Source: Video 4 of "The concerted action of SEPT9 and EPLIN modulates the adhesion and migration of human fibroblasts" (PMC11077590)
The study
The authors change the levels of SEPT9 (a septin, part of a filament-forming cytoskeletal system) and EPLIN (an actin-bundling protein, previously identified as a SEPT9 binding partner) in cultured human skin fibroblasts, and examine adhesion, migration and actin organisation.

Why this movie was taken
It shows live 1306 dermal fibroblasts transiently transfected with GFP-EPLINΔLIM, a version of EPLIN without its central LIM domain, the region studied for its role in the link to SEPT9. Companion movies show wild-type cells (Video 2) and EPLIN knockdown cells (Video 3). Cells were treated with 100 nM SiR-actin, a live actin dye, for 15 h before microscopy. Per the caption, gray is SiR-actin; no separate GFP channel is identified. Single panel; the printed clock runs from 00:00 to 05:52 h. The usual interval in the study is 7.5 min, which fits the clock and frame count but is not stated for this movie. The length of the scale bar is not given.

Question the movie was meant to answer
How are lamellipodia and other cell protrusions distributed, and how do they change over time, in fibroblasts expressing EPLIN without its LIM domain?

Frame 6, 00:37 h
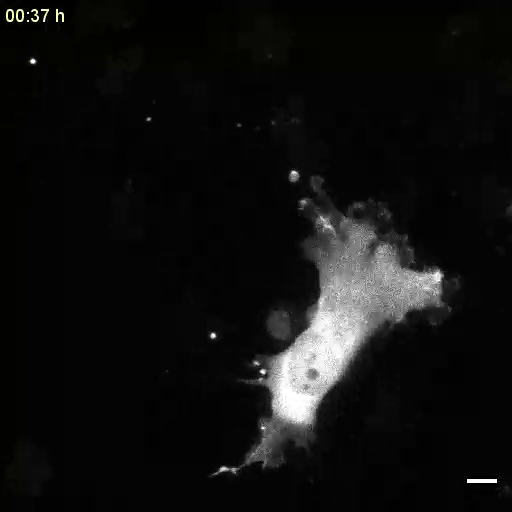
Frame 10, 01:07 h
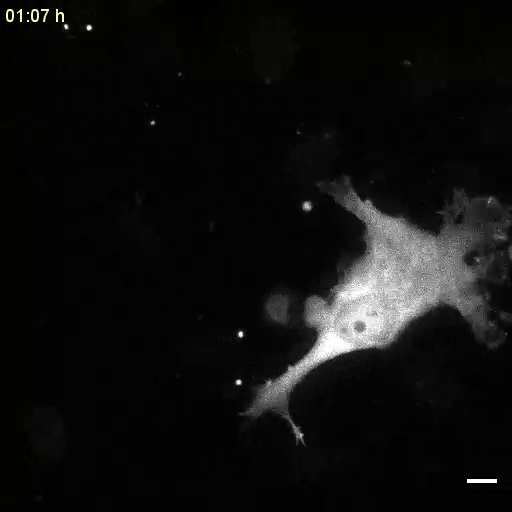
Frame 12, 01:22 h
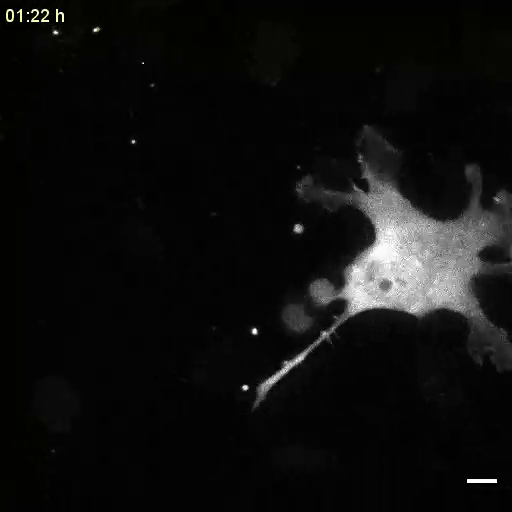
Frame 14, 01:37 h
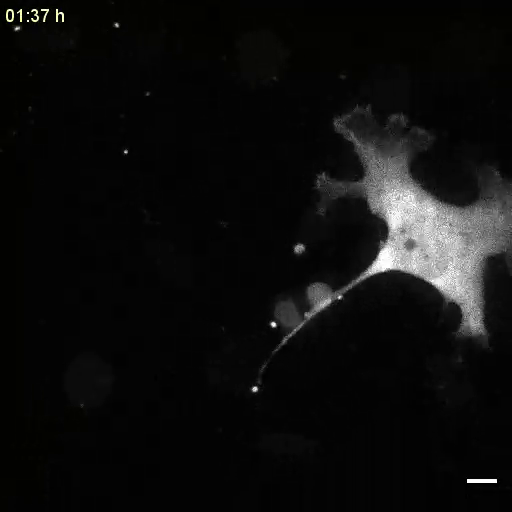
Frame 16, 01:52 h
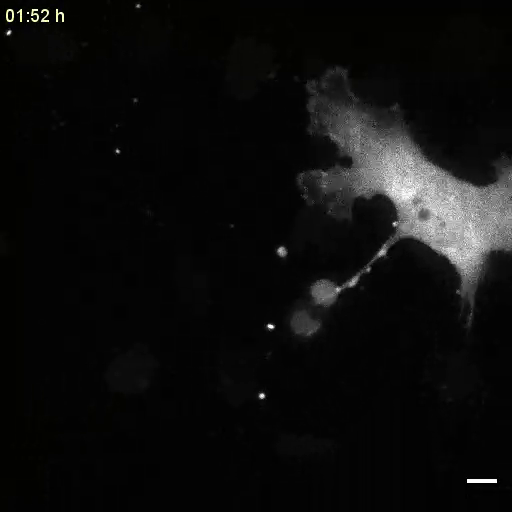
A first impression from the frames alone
Tails form a relay: former protrusions become anchors, and a new one is present before the old one is lost. Seen: four successive tails develop from earlier lobes or arms. The far-side process is tapering while the first tail remains (01:52-02:15); the upper arm is still extended as the far-side tail goes (03:15-03:30); the knob-tipped arm trails before the upper-arm tail retracts (04:15-04:45). At 05:52 a thin tail and opposing arms coexist. Inference: failed fronts may keep adhesions and become the next rear, so the scattered protrusions could supply backup anchors and cause the turning, rather than only wasting effort. The notes describe each tail but not the overlap as a rule. Four events in one cell could be chance in any multipolar fibroblast.

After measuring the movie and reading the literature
Old fronts become tails, as fibroblasts ordinarily do
In one fibroblast carrying a shortened EPLIN protein, three of four named tails could be traced to earlier bulges or arms, but the cell nearly always had several arms, so having another one present when a tail was lost is what chance would give.

The relay rule could not be properly tested: that needs adhesion labelling and complete protrusion histories in many cells, and there is one cell here. The tests that could be run came out null.

A fibroblast with several arms moves by letting some advance while others are left behind. In this cell, expressing EPLIN without its LIM domain, 3 of 4 named tails trace to earlier protrusions: the lower-left tail to an end lobe, the upper tail to a ruffling lobe, the knob-tipped tail to the corner of a ruffling front. Stage drift does not explain this. The fourth is misread: a thin downward spur disappears by about 02:52, and a different rightward arm, mostly off-field before, is the tail that goes at 03:30. Later frames show a right arm tapering, collapsing, ruffling again and retracting.

Another protrusion was present at 3 of 3 hand-offs, but 90% of frames contain at least two, so four of four would arise by chance with probability 0.65. The count is imperfect, with errors both ways. The stricter rule, a successor already tapered, holds in 2 of 3.

One hand-off is suggestive. The upper tail's tip moves 2-3 um per frame for about 38 min, then 15-38 um per frame while the knob-tipped tail mostly holds (0.3 and 3.1 um). Against this, the knob tip moved 8.4 um as that fast release began, and later slipped and re-stuck. Turns lie near 2 of 3 losses, but the far-arm turn peaks before the loss, and pooled turning and speed match shifted times (p = 0.48 and 0.45). Three events give little power.

A lobe or front also became a rear in the one wild-type and the one knockdown cell examined, so conversion is not peculiar to this cell. Ordered hand-off was not scored there. Faint nucleus-like patches suggest unlabelled neighbours that may steer the cell, an untested inference.

The paper already reports simultaneous protrusions for this movie. Fig 8E-F shows shorter paxillin adhesions with the mutant, in fixed cells; Figs 3, 6, 7, 9 and S5 contain no tail succession. The nearest opened description, PMC10881163, has fibroblasts making transient fronts and abruptly, passively releasing a narrow tail. What is left is the traced origin of three tails in one cell. Seen: lineages, overlaps and tip motion. Untested: anchoring, dependence between tails, turning, and any link to EPLIN.

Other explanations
1. Relay/backup-anchor rule (tail loss depends on a second anchor): about 7%. For: T3/T4; 2 of 3 tapered overlaps. Against: far arm lost with no tapered successor; T4's tip itself moved 8.4 um as T3 began its fast release; right arm ruffled again after collapse; overlap expected by chance.
2. Tail loss or anchoring causes turning: about 5%. For: strong turns lie near 2 of 3 losses (T1, far arm) and the fastest step, 107 um/h, follows far-arm loss. Against: the far-arm turn peaks at frame 27, before the loss at 28-29; T3 loss has a turn of only 2-16 deg; pooled p = 0.48. About three events, so low power.
3. EPLINdeltaLIM weakens adhesion and so makes many tails: about 10%, may add to the best explanation. For: EPLINdeltaLIM adhesions are shorter than WT in Fig 8F (about 3 vs 3.7 um by eye). Against: one cell; WT and KD cells convert lobes too; smaller adhesions do not obviously predict long-held tails.
4. Unlabelled neighbours or debris decide which arm holds: about 15% as a contributor. Faint nucleus-like patches in Videos 2-4 and round debris touching T1; identity inferred, untested.
5. Artefact: under 3% for the core lineages; defocus at 43-45 and off-field arms limit some.

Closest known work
PMC10881163 (opened), nearest: fibroblasts make transient front protrusions and retract a narrow tail abruptly, often rather passively through adhesion release. Same: transient fronts, abrupt tail release. Left as new here: only the traced origin of 3 tails in one cell; no rule.
PMC11077590 (source, opened): simultaneous protrusions; no tail lineage.
Abstract only: PMC7265309, dendritic cells retract competing protrusions via microtubules/RhoA, amoeboid cells, no relay; PMC10724141, Rac in protrusion followed by Rho in retraction, no tail inheritance; PMC7407199, elongated fibroblasts without lamellipodia, weak match.
No hit in 7 searches stated the relay rule; only openly licensed titles and abstracts were searched.

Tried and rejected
Automatic nucleolus tracking drifted off the nucleus and was discarded; a check uses hand-read, interpolated positions. Automatic protrusion counting merges broad lobes with the body (count 1 in frames 2, 22, 24-26) and includes touching debris in places, so errors run both ways; it serves only the overlap null. The turning/speed test was null and was not validated on a known positive; it fails to support turning but does not refute it. Stage drift checked and rejected. In my first draft I listed the upper-left branches (8-16) and left foot (1-5) as lobes lost without a tail; on recheck the branches merge into the left front and the foot thins to a fibre first, so they are withdrawn.

